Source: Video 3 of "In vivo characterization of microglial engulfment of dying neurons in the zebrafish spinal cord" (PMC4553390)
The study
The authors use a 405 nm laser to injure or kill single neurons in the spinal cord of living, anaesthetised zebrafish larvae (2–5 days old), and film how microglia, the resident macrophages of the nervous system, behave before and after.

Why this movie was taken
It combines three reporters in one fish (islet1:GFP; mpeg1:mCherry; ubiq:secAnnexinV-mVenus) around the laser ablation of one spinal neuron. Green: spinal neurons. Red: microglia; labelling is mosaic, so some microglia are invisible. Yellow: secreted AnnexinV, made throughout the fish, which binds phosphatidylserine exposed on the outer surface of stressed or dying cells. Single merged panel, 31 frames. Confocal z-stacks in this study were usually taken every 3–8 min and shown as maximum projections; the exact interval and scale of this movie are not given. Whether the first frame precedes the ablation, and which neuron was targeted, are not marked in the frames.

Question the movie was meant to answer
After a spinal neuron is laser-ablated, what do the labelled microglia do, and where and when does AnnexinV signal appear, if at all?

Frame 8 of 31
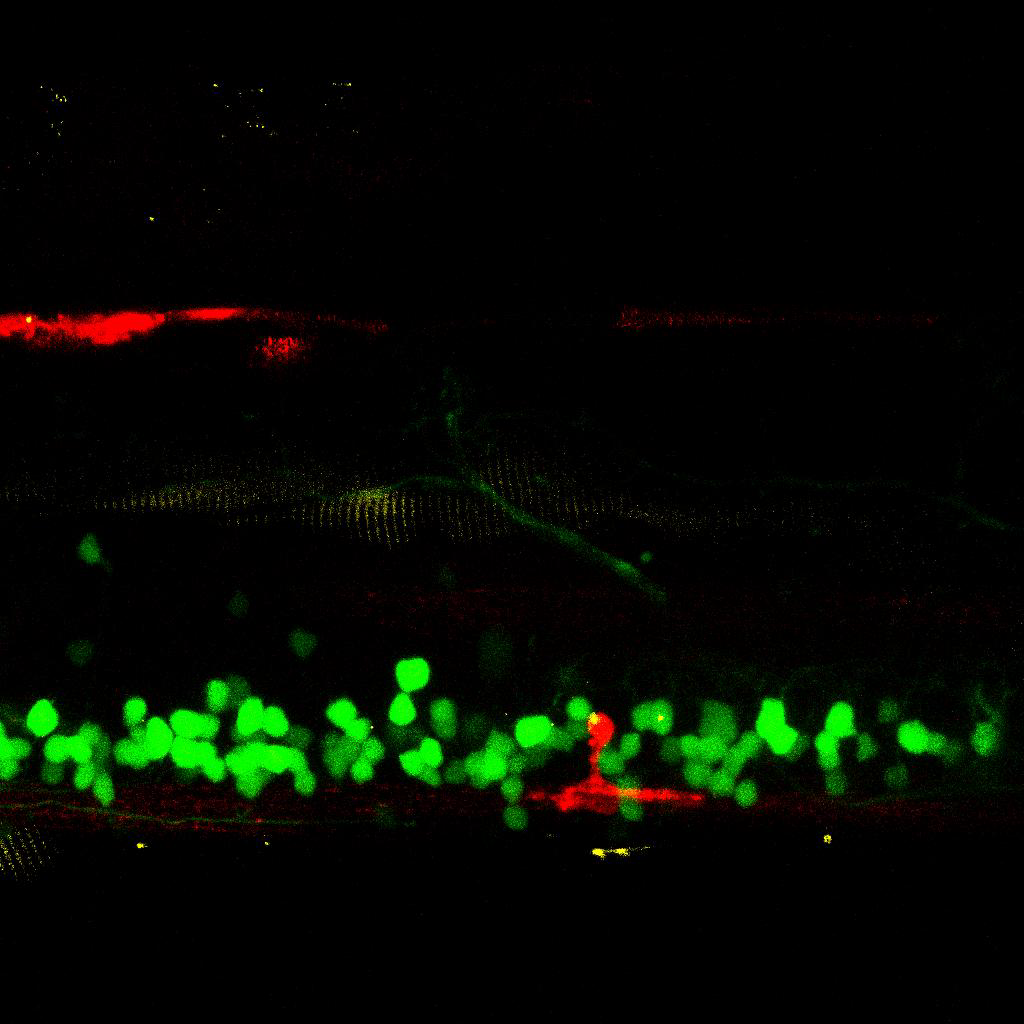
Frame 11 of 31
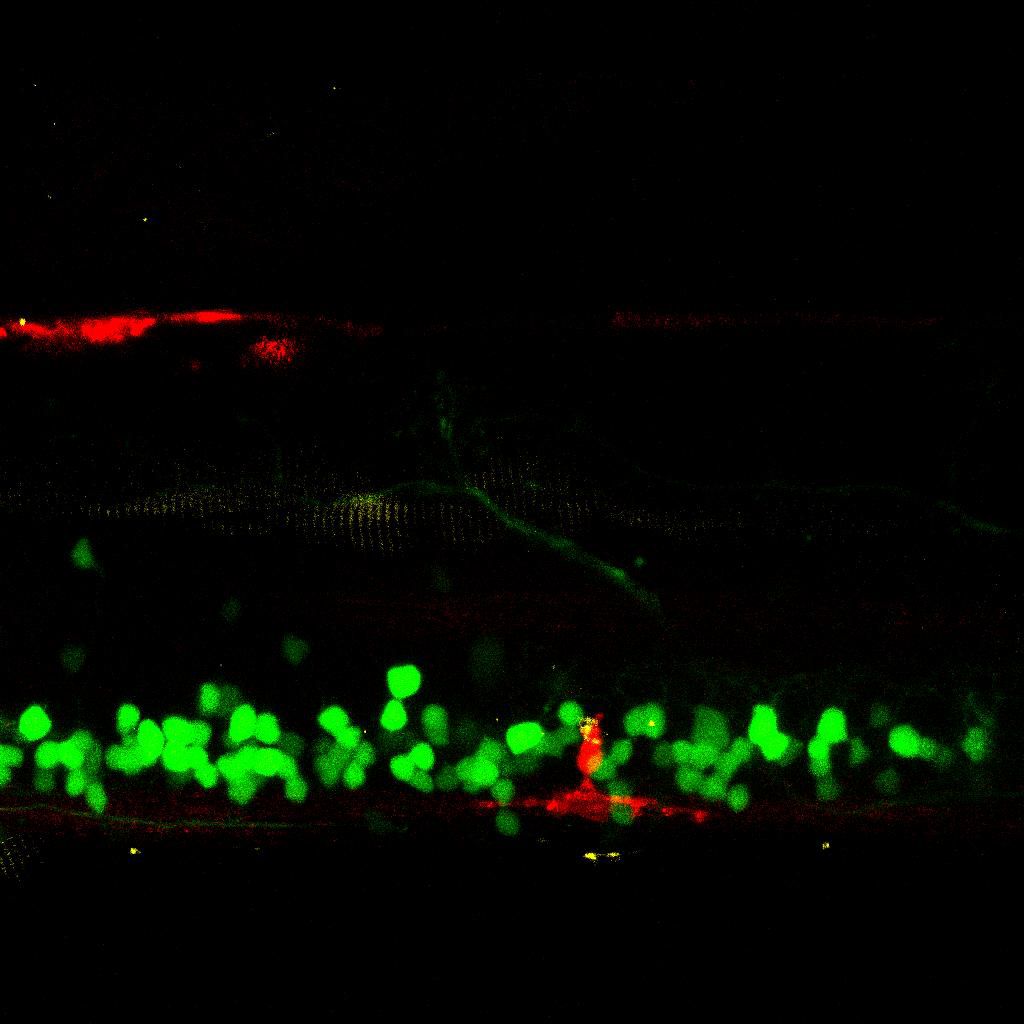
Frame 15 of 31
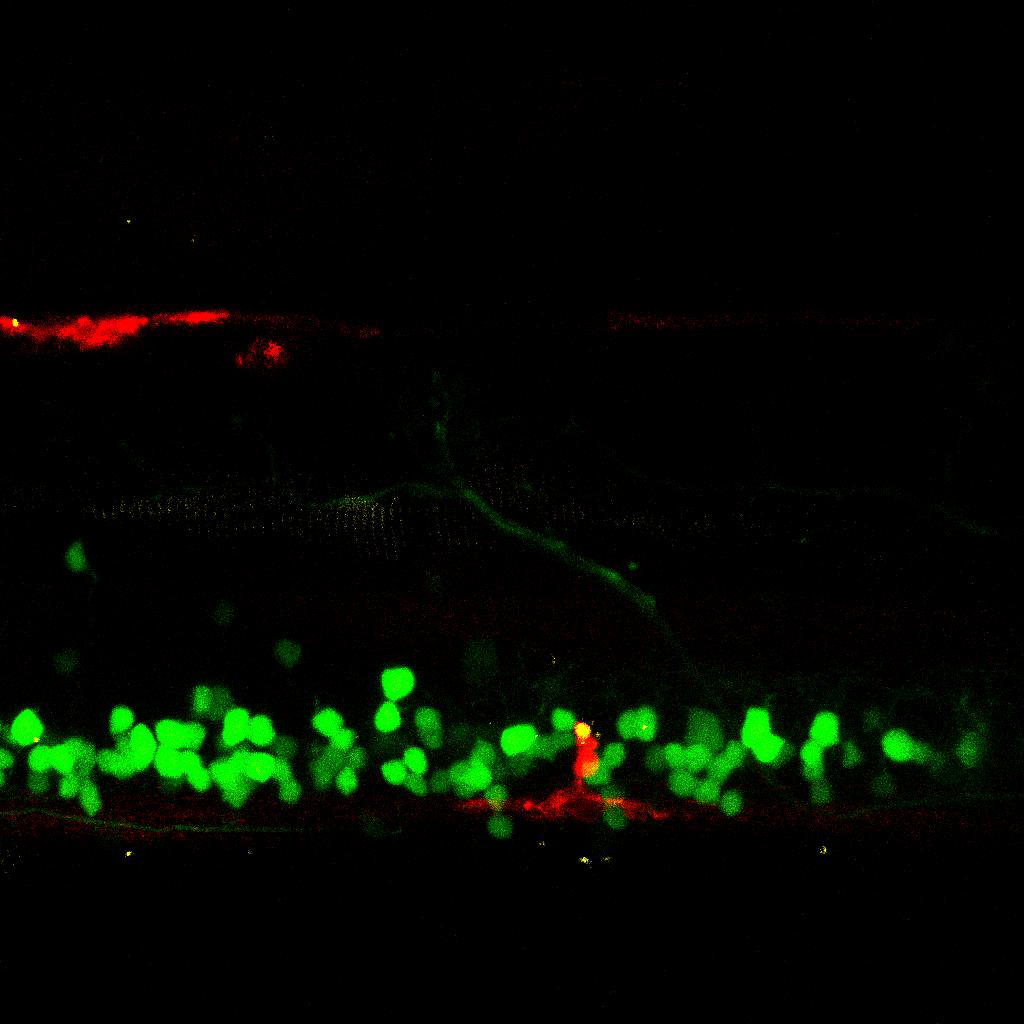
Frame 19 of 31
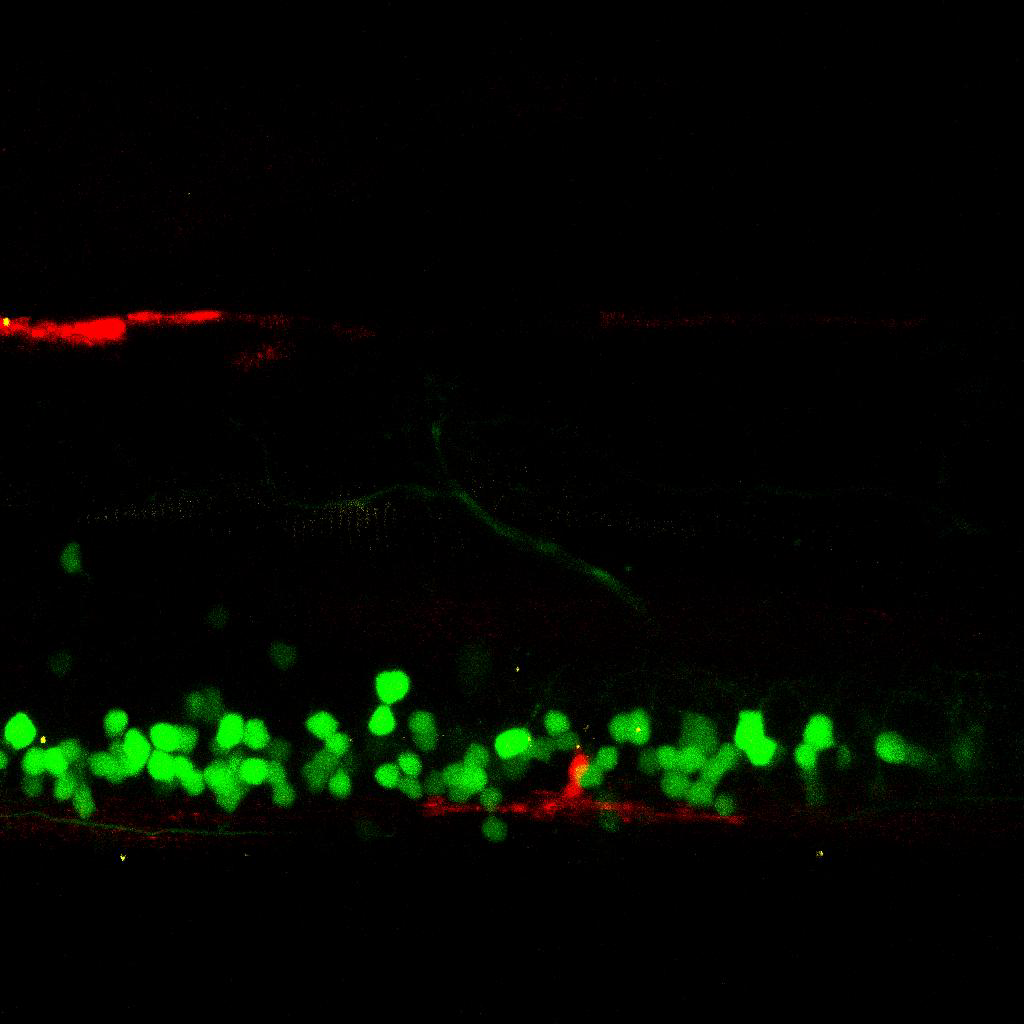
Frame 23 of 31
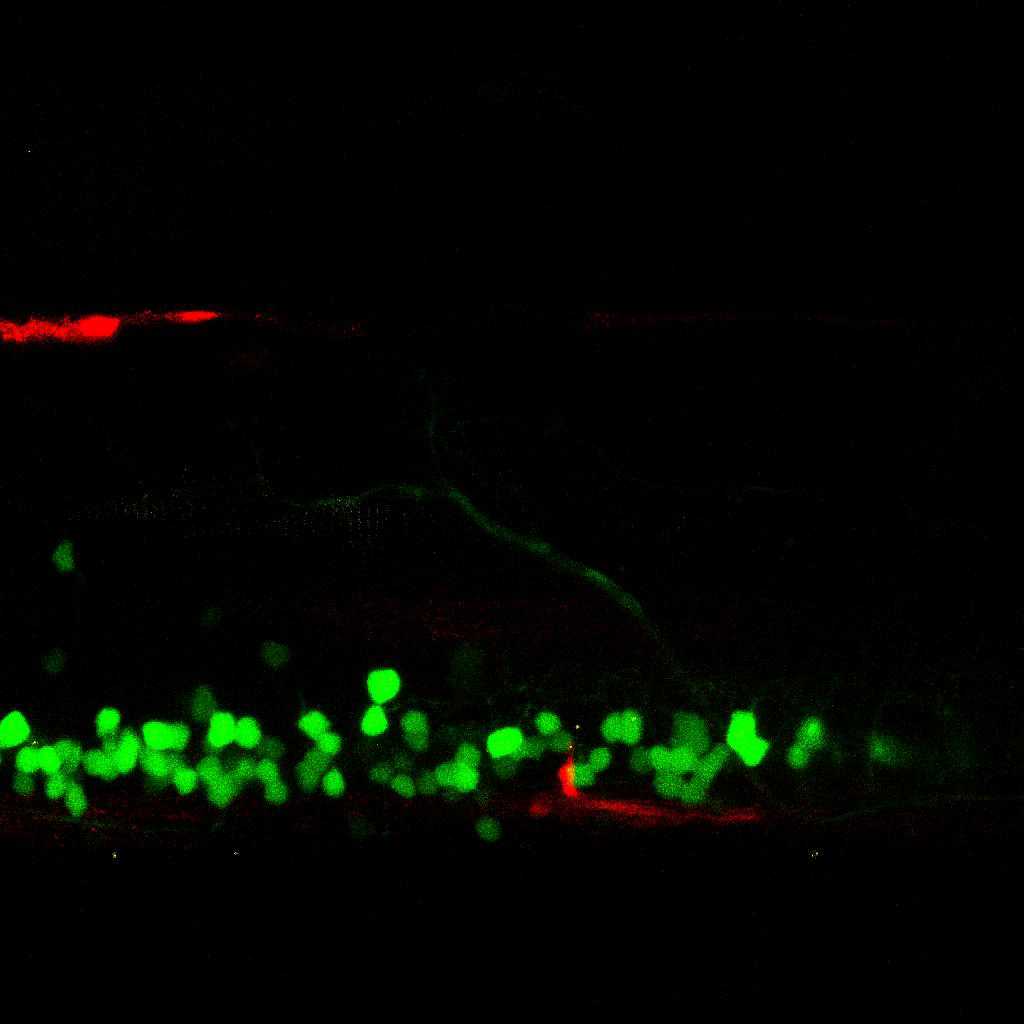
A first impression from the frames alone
AnnexinV-like cargo breaks up at full strength, then vanishes within one frame. Seen: the compact ball holds through frame 16. At frame 17 it becomes several patches reaching down the arm, and at frame 18 almost none is left, while nearby somata and the muscle mVenus change only gradually. Break-up just before loss looks like a switch rather than gradual digestion. Inference: the phagosome may tubulate or divide as it matures, followed by acid quenching of mVenus or calcium-dependent release of AnnexinV. The frame 17 patches could instead be small vesicles that then leave the imaged depth, or ingested GFP, because GFP and mVenus are hard to separate in the merge.

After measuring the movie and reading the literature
Engulfed AnnexinV-marked debris splits, moves, then abruptly vanishes
Inside one zebrafish microglial cell, a glowing ball of swallowed nerve-cell debris shifted down the cell's arm in pieces and went dark within one frame of about 6 minutes, while the cell and its neighbours stayed bright.

First, the limits. This is one cargo in one microglia in one movie. The tests that would show cause (raw channels and z-stacks, a pH-resistant AnnexinV tag, a lysosome marker, a second event) cannot be run here.

A spinal neuron was killed and a ventral microglia sent an arm up among the green somata. AnnexinV-mVenus, marking dying material, then appeared over that arm. Did this cargo break up while bright and vanish at once?

Yes, with corrections. Cargo pixels number 123, 142, 171, 132 and 131 in frames 13-17, then 6 and 7. The loss holds at every threshold from 80 to 230 and in summed green above the soma background. Frames 13-16 show one ball; frame 17 shows two main pieces, the larger about 5 µm lower (scale). Against the simple story, peak brightness had already fallen by frame 17, and frames 9-12 show earlier pieces and a dip that recovered. Break-up therefore does not always lead to loss.

The loss is specific to cargo. The overlapping soma keeps 98% of its green across the step, the cargo position 8%. Nearby specks persist and arm mCherry is unchanged. Depth landmarks match in frames 17 and 18. The ventral edge of the stack may have been poorly sampled in these two frames, but after the refocus at frame 19 no cargo returns. Loss inside the cell is thus the best reading; exit from the imaged depth remains the main rival at about 20%.

Late phagosome maturation, with acid quenching or digestion of mVenus, would explain this. That is inference. Tubulation and calcium-dependent release are untested. Because of the frame interval, "at once" means about 6 minutes.

No other movie allows a repeat. Video 2 has AnnexinV without labelled microglia, and its signal persists. Videos 4 and 5 lack AnnexinV.

The source paper shows much of this. Figure 5E is frame 17, with an uneven yellow string visible in the arm, and its caption says debris is transported away and conceivably degraded. Break-up and suddenness are not stated. Phagosome break-up before degradation is known for worm exophers, and acid quenching of GFP in engulfed corpses is known, though gradual in flies. What is left is a timing detail from one cell: a reason to image faster, not a mechanism.

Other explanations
1. Cargo carried out of the imaged depth, about 20%. For: it was moving down the arm in frame 17; stacks span about 10-30 µm; lower ventral somata look dimmer in frames 17-18 and base green falls 15.9, 10.0, 8.3 over frames 16-18, so the ventral edge may have been under-sampled. Against: the axon and streak match across the step, base yellow is 0 then 3 px, refocused frames 19-21 show no cargo, and no new yellow cluster appears beside the cell beyond small specks and the soma overlap.
2. Focus or stage shift alone, about 3%. Against: neighbouring somata hold 0.86-1.0.
3. Bleaching, <3%. Against: specks persist.
4. Display clipping makes a fast fade look like a step. It affects sharpness only; the step holds at all thresholds and in summed green, but the display is contrast-adjusted, so a faint remainder could be hidden.
5. Ingested GFP rather than mVenus, about 5%. Against: cargo is yellow like muscle and specks while somata are pure green; the arm was already there in frames 4-6 with almost no cargo. The merge cannot fully separate them.
6. AnnexinV release by falling calcium, or expulsion from the cell: not tested; no new external signal seen.

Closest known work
Nearest: PMC4553390 (opened), the same event; reports transport, disappearance and suggested degradation. Left as new: the timing (loss within one interval) and the change to pieces in the frame before.
PMC10023159 (passages opened): neuron-derived exophers engulfed by worm skin break into smaller phagosome vesicles before degradation. Same order; differs in organism, phagocyte and markers, and contents are lost gradually.
PMC7612538 (passages opened): CharON in fly macrophages; GFP quenches gradually as corpses acidify. Same principle; slower, different reporter.
PMC11024195 (passages opened): tandem mCherry-eGFP probe, eGFP quenches in acidic phagosomes of cultured phagocytes; not AnnexinV.
PMC11581207 (passages opened): worm polar-body cargo disappears about 86 min after internalisation; not AnnexinV.
PMC9674339 (passages opened): zebrafish microglia engulf secA5-BFP neurons at branch tips; passages read do not describe reporter loss.
PMC13125305 and PMC13250125 (passages opened): acidification, resolution, gastrosome; no one-frame AnnexinV loss in passages read.

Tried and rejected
Rejected as main cause: duplicated frames (only 1-3), lateral drift (registered), focus change, bleaching, soma overlap (0.98 across the loss), choice of threshold. A mask excluding somata gave only 59 px in frame 16 because it cut off part of the ball, against 132 px unmasked; it is not used for the shape or area claims. Enlarged Fig 5E-F and Fig 4 were added. Video 2 has no one-frame drop >85%. Searches 18-22, 26, 27, 31 found no report of this exact step.

